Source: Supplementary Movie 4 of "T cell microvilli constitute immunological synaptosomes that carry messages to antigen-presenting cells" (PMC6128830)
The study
The authors ask what microvilli, the thin finger-like projections on the T cell surface, do during T cell activation. They follow them by electron microscopy and with fluorescent probes on antigen-presenting surfaces and cells.

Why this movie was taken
T cells meet antigen either in a stable contact (synapse) or while moving (kinapse); this movie covers moving cells. OTII TCR-transgenic mouse CD4+ T cell blasts express V5G (GFP-tagged Vstm5, a membrane probe for microvilli; green). TCRβ is labelled with H57 Fab-Alexa594 (taken to be the red channel; yellow is overlap). Cells sit on a planar lipid bilayer presenting OVA323-339/I-Ab and ICAM-1, imaged by TIRF microscopy, which shows mainly what is close to the bilayer. Single merged panel. Cells were imaged for at least 2 h and moving ones selected; this clip's frame interval and time span are not stated, and no clock or scale bar is visible in the two frames checked.

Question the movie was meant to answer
How do the V5G and TCRβ signals behave, in the cells and on the surface around them, as T cells move over the bilayer?

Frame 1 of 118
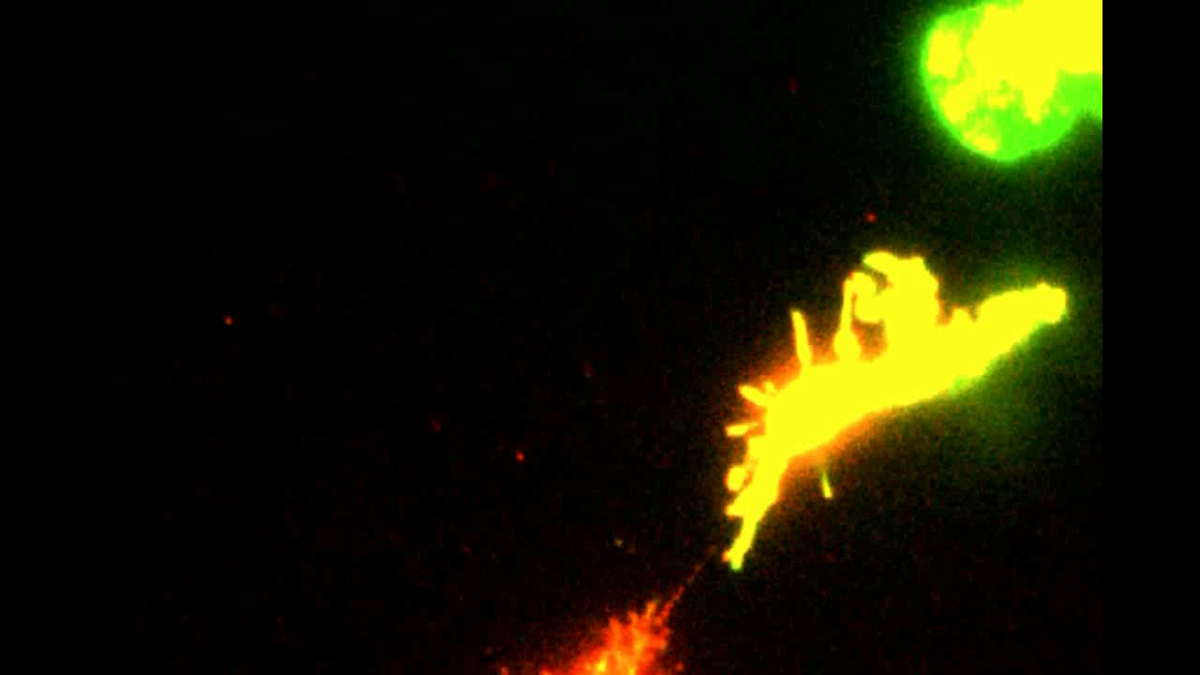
These CD4+ T cell blasts are reading antigen with their undersides: TCRs bind OVA peptide/I-Ab on the bilayer, LFA-1 grips ICAM-1, and actin-driven microvilli extend the membrane that makes first contact. T cells that keep crawling while signalling form a kinapse, in which contacts are made at the front and must be broken at the rear. The experiment asks what becomes of microvillar membrane (V5G) and TCRβ during that cycle.

The central cell already looks polarized, with an elongated body, a narrow tapering end, and finger-like and lobed protrusions mostly along one flank, though one frame cannot show which way it is travelling. V5G and TCRβ overlap through its body and protrusions, but the signal is saturated, so their finer distribution is hidden. Its neighbour has a rounded footprint, with TCRβ in patches inside a V5G-dominated margin, suggesting a less polarized contact.

A thin, beaded TCRβ line runs from near the tapering end to a frayed, TCRβ-rich, V5G-poor patch. This could be membrane left behind by a cell, or the edge of a T cell expressing little V5G. Sparse TCRβ dots lie on the otherwise bare bilayer; they may be shed receptor-bearing fragments or just free Fab, and their origin is not visible here.

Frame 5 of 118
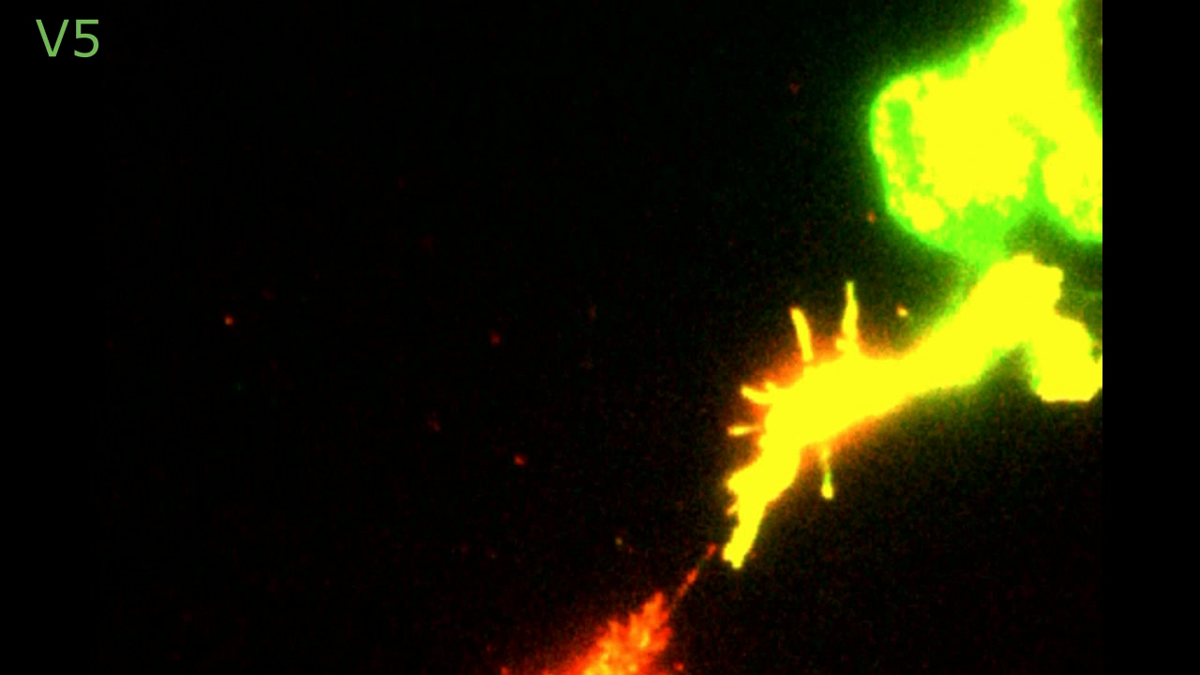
The central T cell now shows its direction: it builds new contact at the blunt end, away from the tapering end, which is therefore the rear. Broad lobes push out there and change shape, one briefly spreading as a V5G-rich sheet toward the neighbour before it is replaced, probably as actin polymerization tests new bilayer. The tapering tip has not moved, so the cell is stretching more than travelling, with its rear still held, probably by LFA-1–ICAM-1 and TCR–pMHC bonds.

The flank lobe is withdrawn, and a small particle carrying both V5G and TCRβ remains where it stood. It looks like membrane left on the bilayer, though a tether too thin to see could still join it to the cell. The rear fingers stay in place, as expected if their tips are anchored, and one on the opposite flank now has a thin neck and a swollen tip.

The neighbour has spread until its V5G-rich margin meets the central cell. The TCRβ-rich patch and the brightest older dots stay put, so they are immobilized rather than diffusing.

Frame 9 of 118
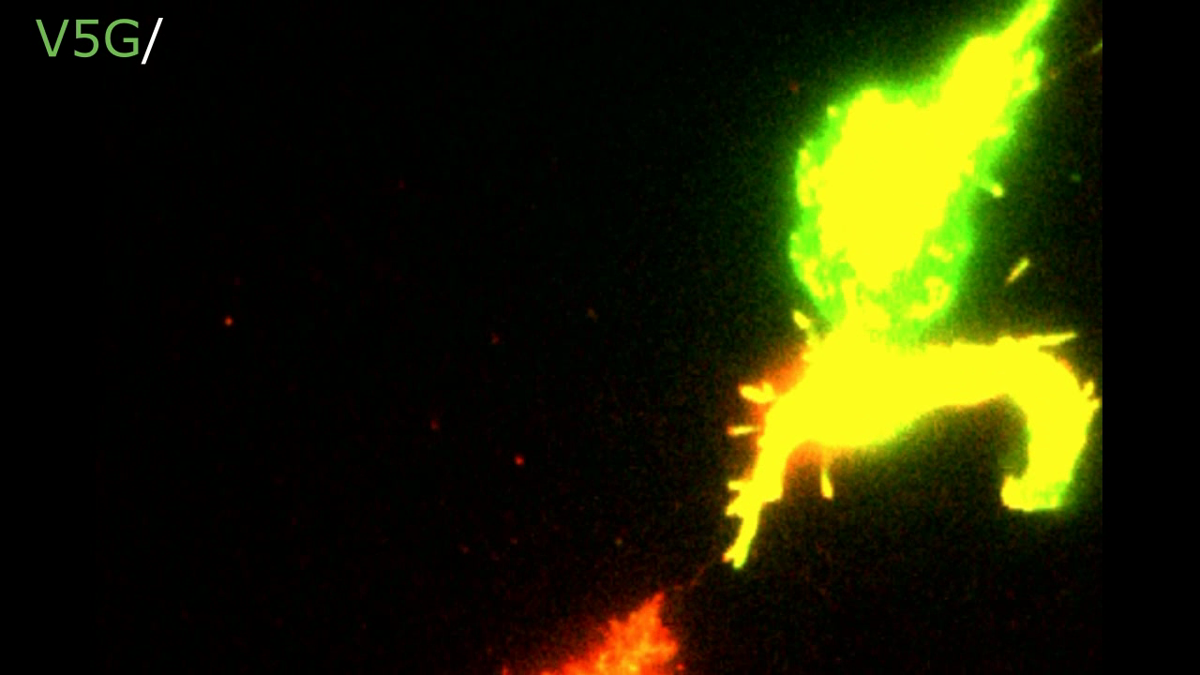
The central T cell is turning rather than simply advancing: it abandons one front lobe while the other lengthens and curls into a hook, probably because actin growth is concentrating in a single leading edge. As the losing lobe withdraws, its finger-like tip stays on the bilayer as a rod carrying both V5G and TCRβ, and holds its place while the cell edge recedes. This fits adhesion outlasting the pull of retraction and a microvillus-like piece breaking off. The flank fingers urge caution, since gaps in their necks later closed, so a gap can be membrane lifted out of TIRF range. The particle noted earlier vanished almost at once, so it was not a lasting deposit.

The neighbour is now clearly polarized, pushing a broad V5G-rich front against the central cell and narrowing behind. Small V5G-bearing particles appeared where its side lobe withdrew, but most were soon gone. The central cell's rear tip remains anchored, while the TCRβ line beyond it fades.

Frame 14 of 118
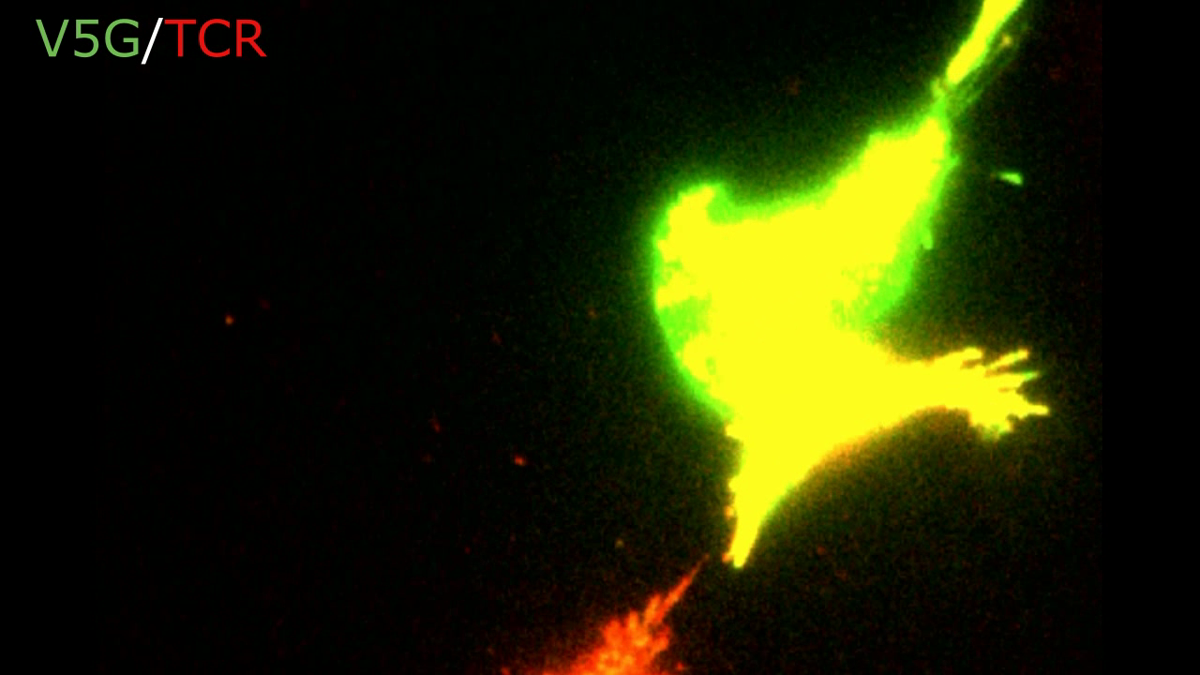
The neighbouring T cell is now crawling in earnest. Its V5G-rich front sweeps sideways and wraps around the central cell's flank while its body follows and its rear draws out into thin strands, as expected when front adhesions outcompete those behind. Several V5G-bearing fingers and particles, some with TCRβ, appear along its retreating side. Most vanish or rejoin within a frame or two, leaving one small V5G-dominated piece, too recent to call stable.

The central cell abruptly collapses its hooked front, then holds a spray of fingers there, probably retraction fibres on residual adhesions, though new filopodia are possible. Its rear tip stays anchored, so it reshapes rather than migrates.

The rod I took for a broken-off microvillus drifted toward the cell, thinned and disappeared, so it was probably still tethered. The TCRβ-rich patch also needs correcting: it now remodels its edge and extends a spike toward the central cell, so it is probably a T cell expressing little V5G, not inert residue.

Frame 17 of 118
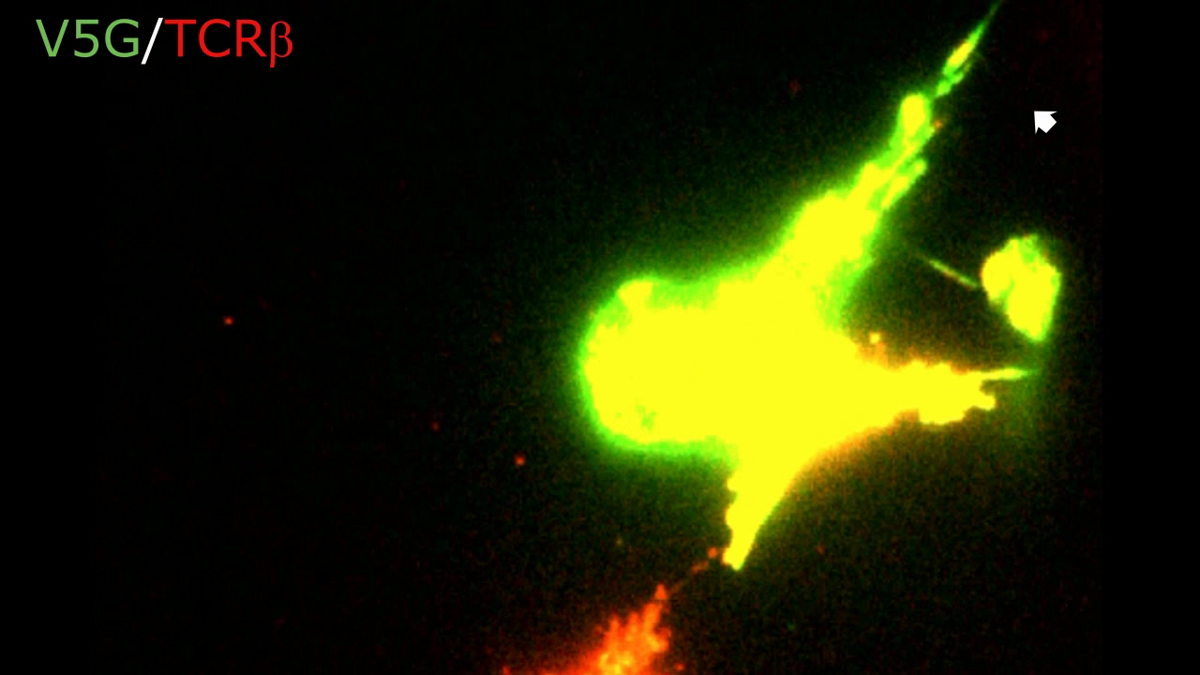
The neighbouring T cell advances its front by laying down new contact and then filling it with receptor. TCRβ and V5G first appear together in a thin leading band, separated from the main footprint by a V5G-dominated strip, and that strip then fills with TCRβ as the lobe surges forward. Probably the front touches down before the membrane behind it presses close, though receptors may also flow in. Its tail meanwhile thins into beaded V5G/TCRβ strands with gaps, as expected of membrane stretched between a moving body and lingering adhesions. Whether any bead is free is still unclear.

The small V5G-dominated piece noted earlier faded and is gone, so it was no deposit. A large patch carrying both markers appears abruptly beside the tail; it is too big for a microvillus and is more likely a cell or lobe touching down.

The central cell draws in its fingers, its rear still anchored. The TCRβ-rich cell's spike thins into a beaded strand, probably during retraction.

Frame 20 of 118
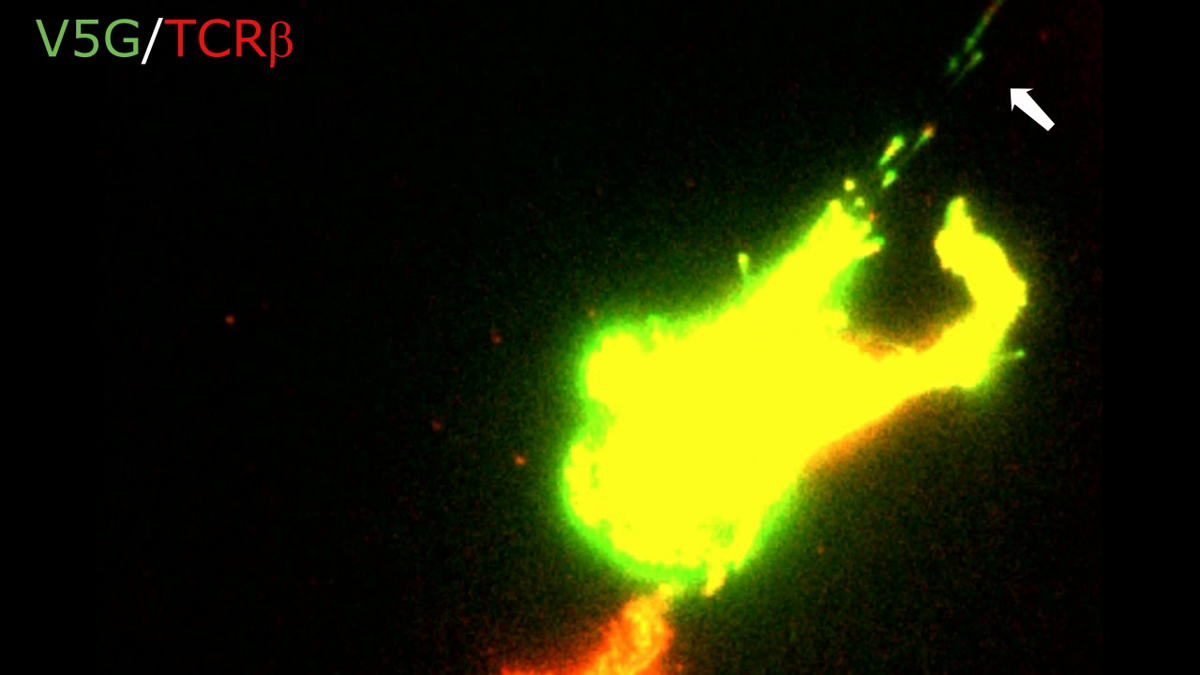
The neighbouring T cell is pulling its rear off the bilayer while its front keeps advancing, and its tail thins until only beads are visible. The beaded strands first thin and dim, then the tail's blunt end pulls back, leaving a line of separate particles along its former course. The nearer ones carry V5G, several with TCRβ; the farther ones are faint and mostly V5G. Probably traction from the front stretches microvillus-like membrane, held by LFA-1 and TCR bonds, into beads. Gaps closed before, so thin membrane lifted out of TIRF range could still join the beads, and they must outlast the tail to count as deposits.

At the front, two bands with TCRβ again appear ahead of a V5G-dominated strip that then fills, supporting stepwise contact. The front swings to overrun the central cell's rear tip and reach the TCRβ-rich cell.

The large patch has lengthened and joined the central cell's front arm, so it was probably that cell's own lobe touching down.

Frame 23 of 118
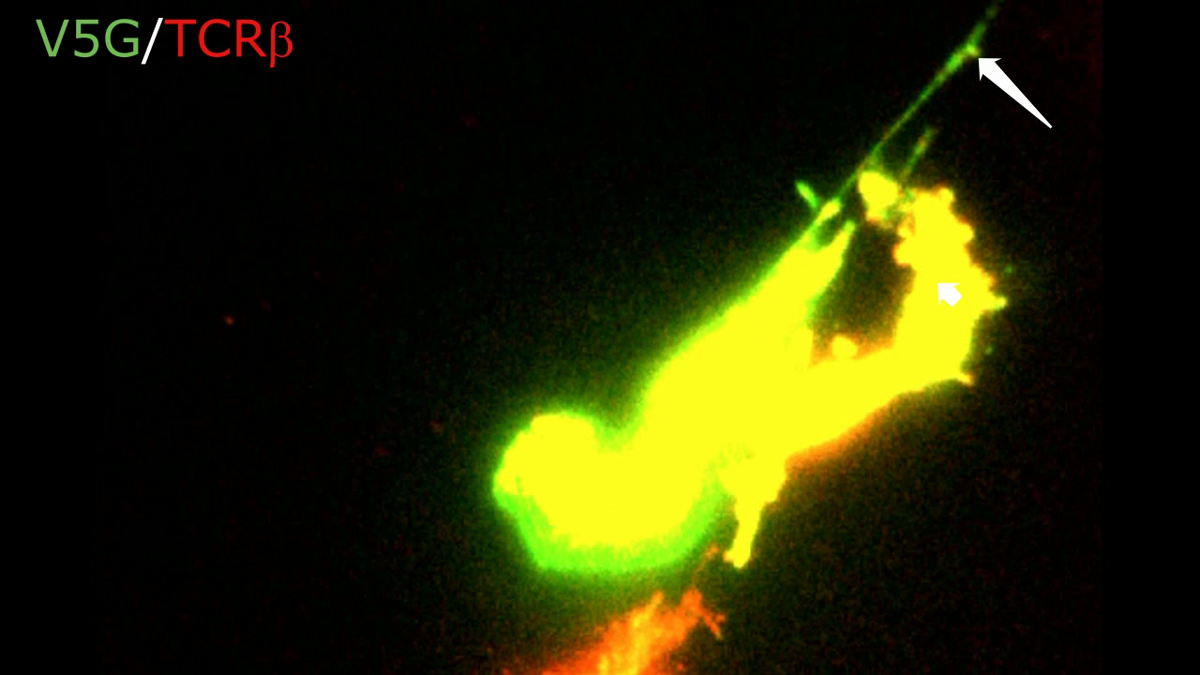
The neighbouring T cell's tail is not yet severed. A fine, nearly straight V5G-dominated thread now joins its rear to the far remnants, so at least some gaps between the beads were probably membrane too thin or too far from the bilayer to see. The thread persists while the front moves away, suggesting a tether under tension, with distant adhesions still holding. TCRβ is scarce along it, either sparse there or below detection.

That cell's leading lobe slides sideways past the TCRβ-rich cell and ends with a broad V5G-rich, TCRβ-poor rim. Here V5G membrane spreads ahead of detectable TCRβ, unlike the earlier double bands, so receptor filling seems to lag contact. The TCRβ-rich cell draws back and its tip frays.

The central cell forks its front arm, drops the outer lobe within two frames, and keeps the other, which broadens with a scalloped, TCRβ-rich edge beside the thread. Its rear finger still holds.

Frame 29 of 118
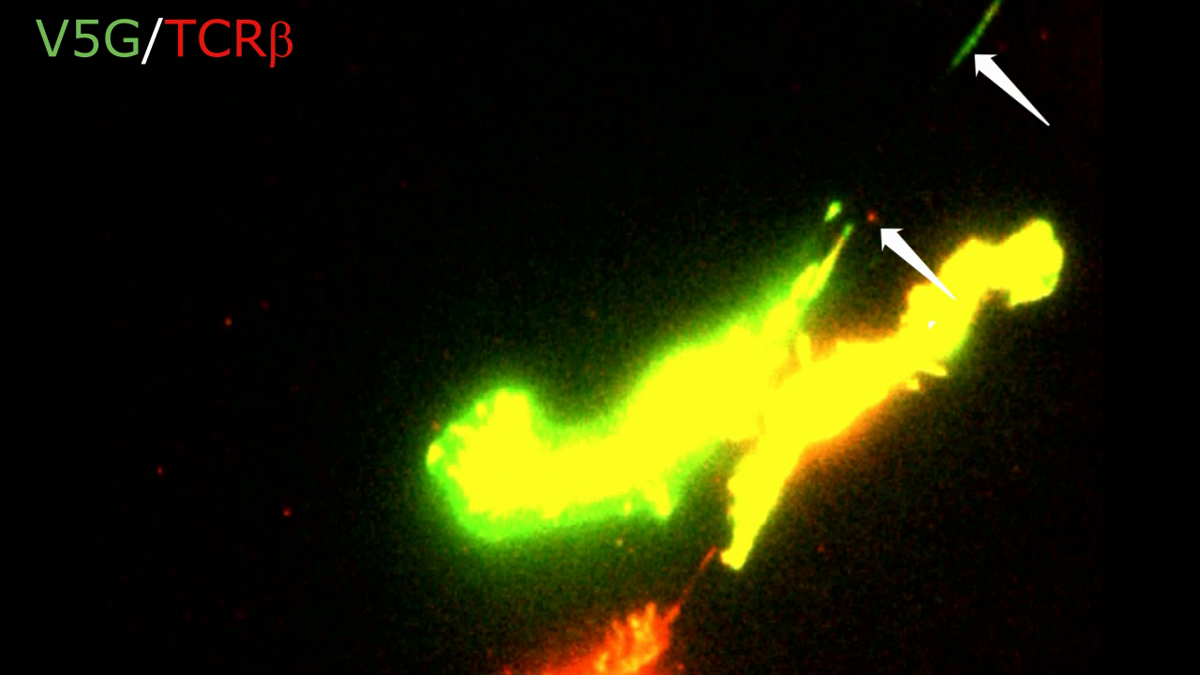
The neighbouring T cell has let go of its distant tail. The thread is lost next to that cell first, and the middle segment follows. When the central cell's arm withdraws from this path, no bridge remains. The far V5G-rich piece stays aligned and in place but shortens from its near end, so it is probably still adhering while its slack end recoils or lifts. It runs out of view and could be held there, but the link to this cell now looks broken.

The central cell abandons that arm and commits to a lobe further out. Several small TCRβ dots appear along the vacated ground. Most go, but one with little V5G holds its position for three frames. It lies exactly where a similar TCRβ dot lay in the first frames, before the neighbour covered the spot, so it is old material uncovered again and not a deposit of this pass.

The neighbour's front collapses within a frame, then re-extends with TCRβ speckled through V5G membrane, suggesting patchy re-contact. The two bodies begin to separate, though the central cell's rear stays anchored.

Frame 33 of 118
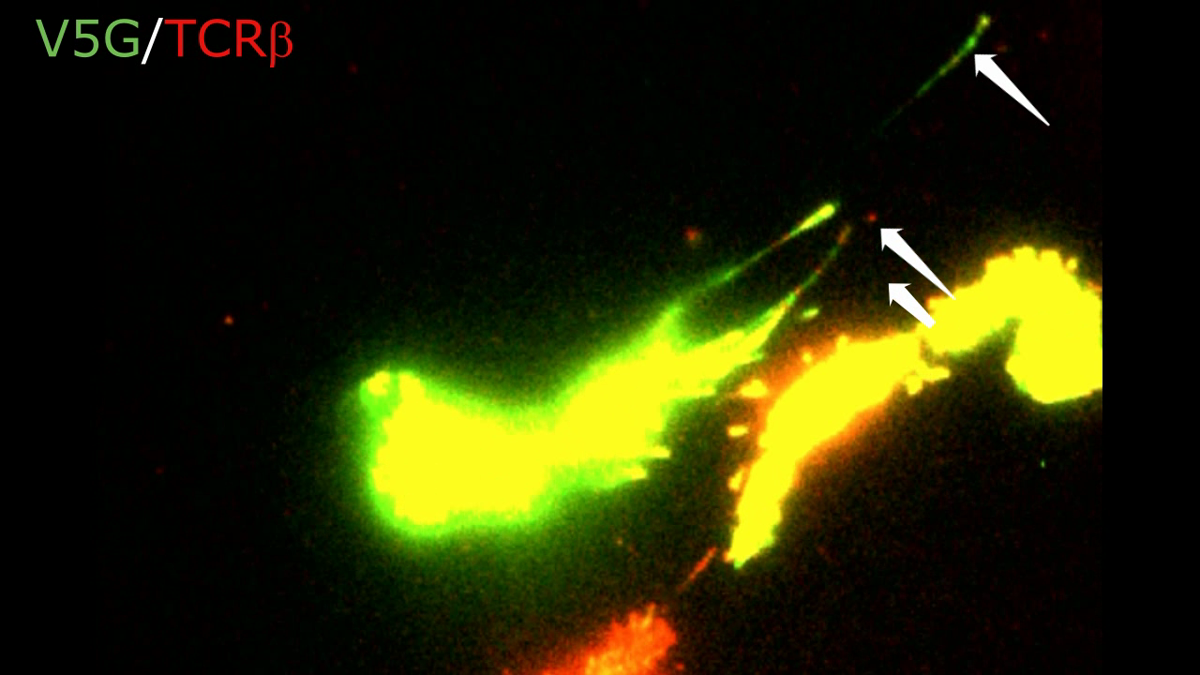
The neighbouring T cell is peeling its rear off the bilayer while its tail tips stay fixed. The V5G-rich dot at its tail rejoins the cell, then draws into a long thin fibre with a swollen tip carrying V5G and TCRβ; a second, beaded fibre also holds its place. Adhesion at the tips, probably through LFA-1 and TCR, is resisting traction from a front that bulges sideways, then moves ahead.

The far V5G-rich thread weakens my claim of a broken link: its near end twice lengthens faintly back toward that tail tip, so part of it had probably lifted out of TIRF range. Its outer end now lies within view, with TCRβ beads along it.

The TCRβ dot beside the tail stays put, strengthening the case for immobilized receptor, whereas a V5G particle left at a withdrawn side lobe lasts three frames and goes.

As the bodies part, the central cell shows short fingers with both markers along the exposed flank. Its front spreads, its rear still anchored.

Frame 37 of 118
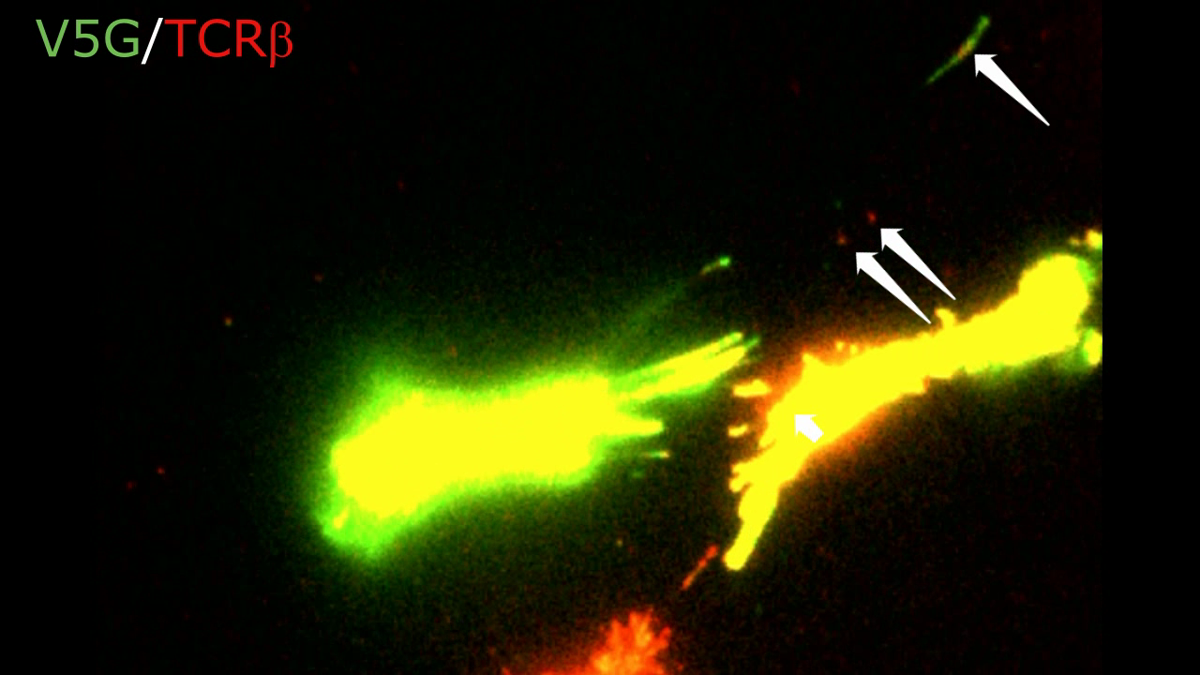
The neighbouring T cell breaks its rear contacts and leaves receptor behind, the clearest deposit so far. Its upper fibre's swollen tip recoils first, leaving a faint V5G dot at the old anchor. The lower fibre then parts, and its end springs back toward the body while a short piece stays, TCRβ-rich at the tip and V5G-bearing nearer the cell. That piece resolves into two dots: the V5G one fades and the TCRβ one holds. Probably TCR–pMHC bonds outlast the membrane's tensile strength, though lifting or loss of V5G below detection could explain the colour split. The earlier TCRβ dot has not moved.

The far thread briefly reaches back toward the tail, then shortens over three frames toward its fixed outer end, as a released tether would, while the cell withdraws. This restores the case for a severed link.

The central cell retracts its hooked lobe, whose tip loses TCRβ signal before V5G, and straightens along the other arm. Its rear stays anchored.

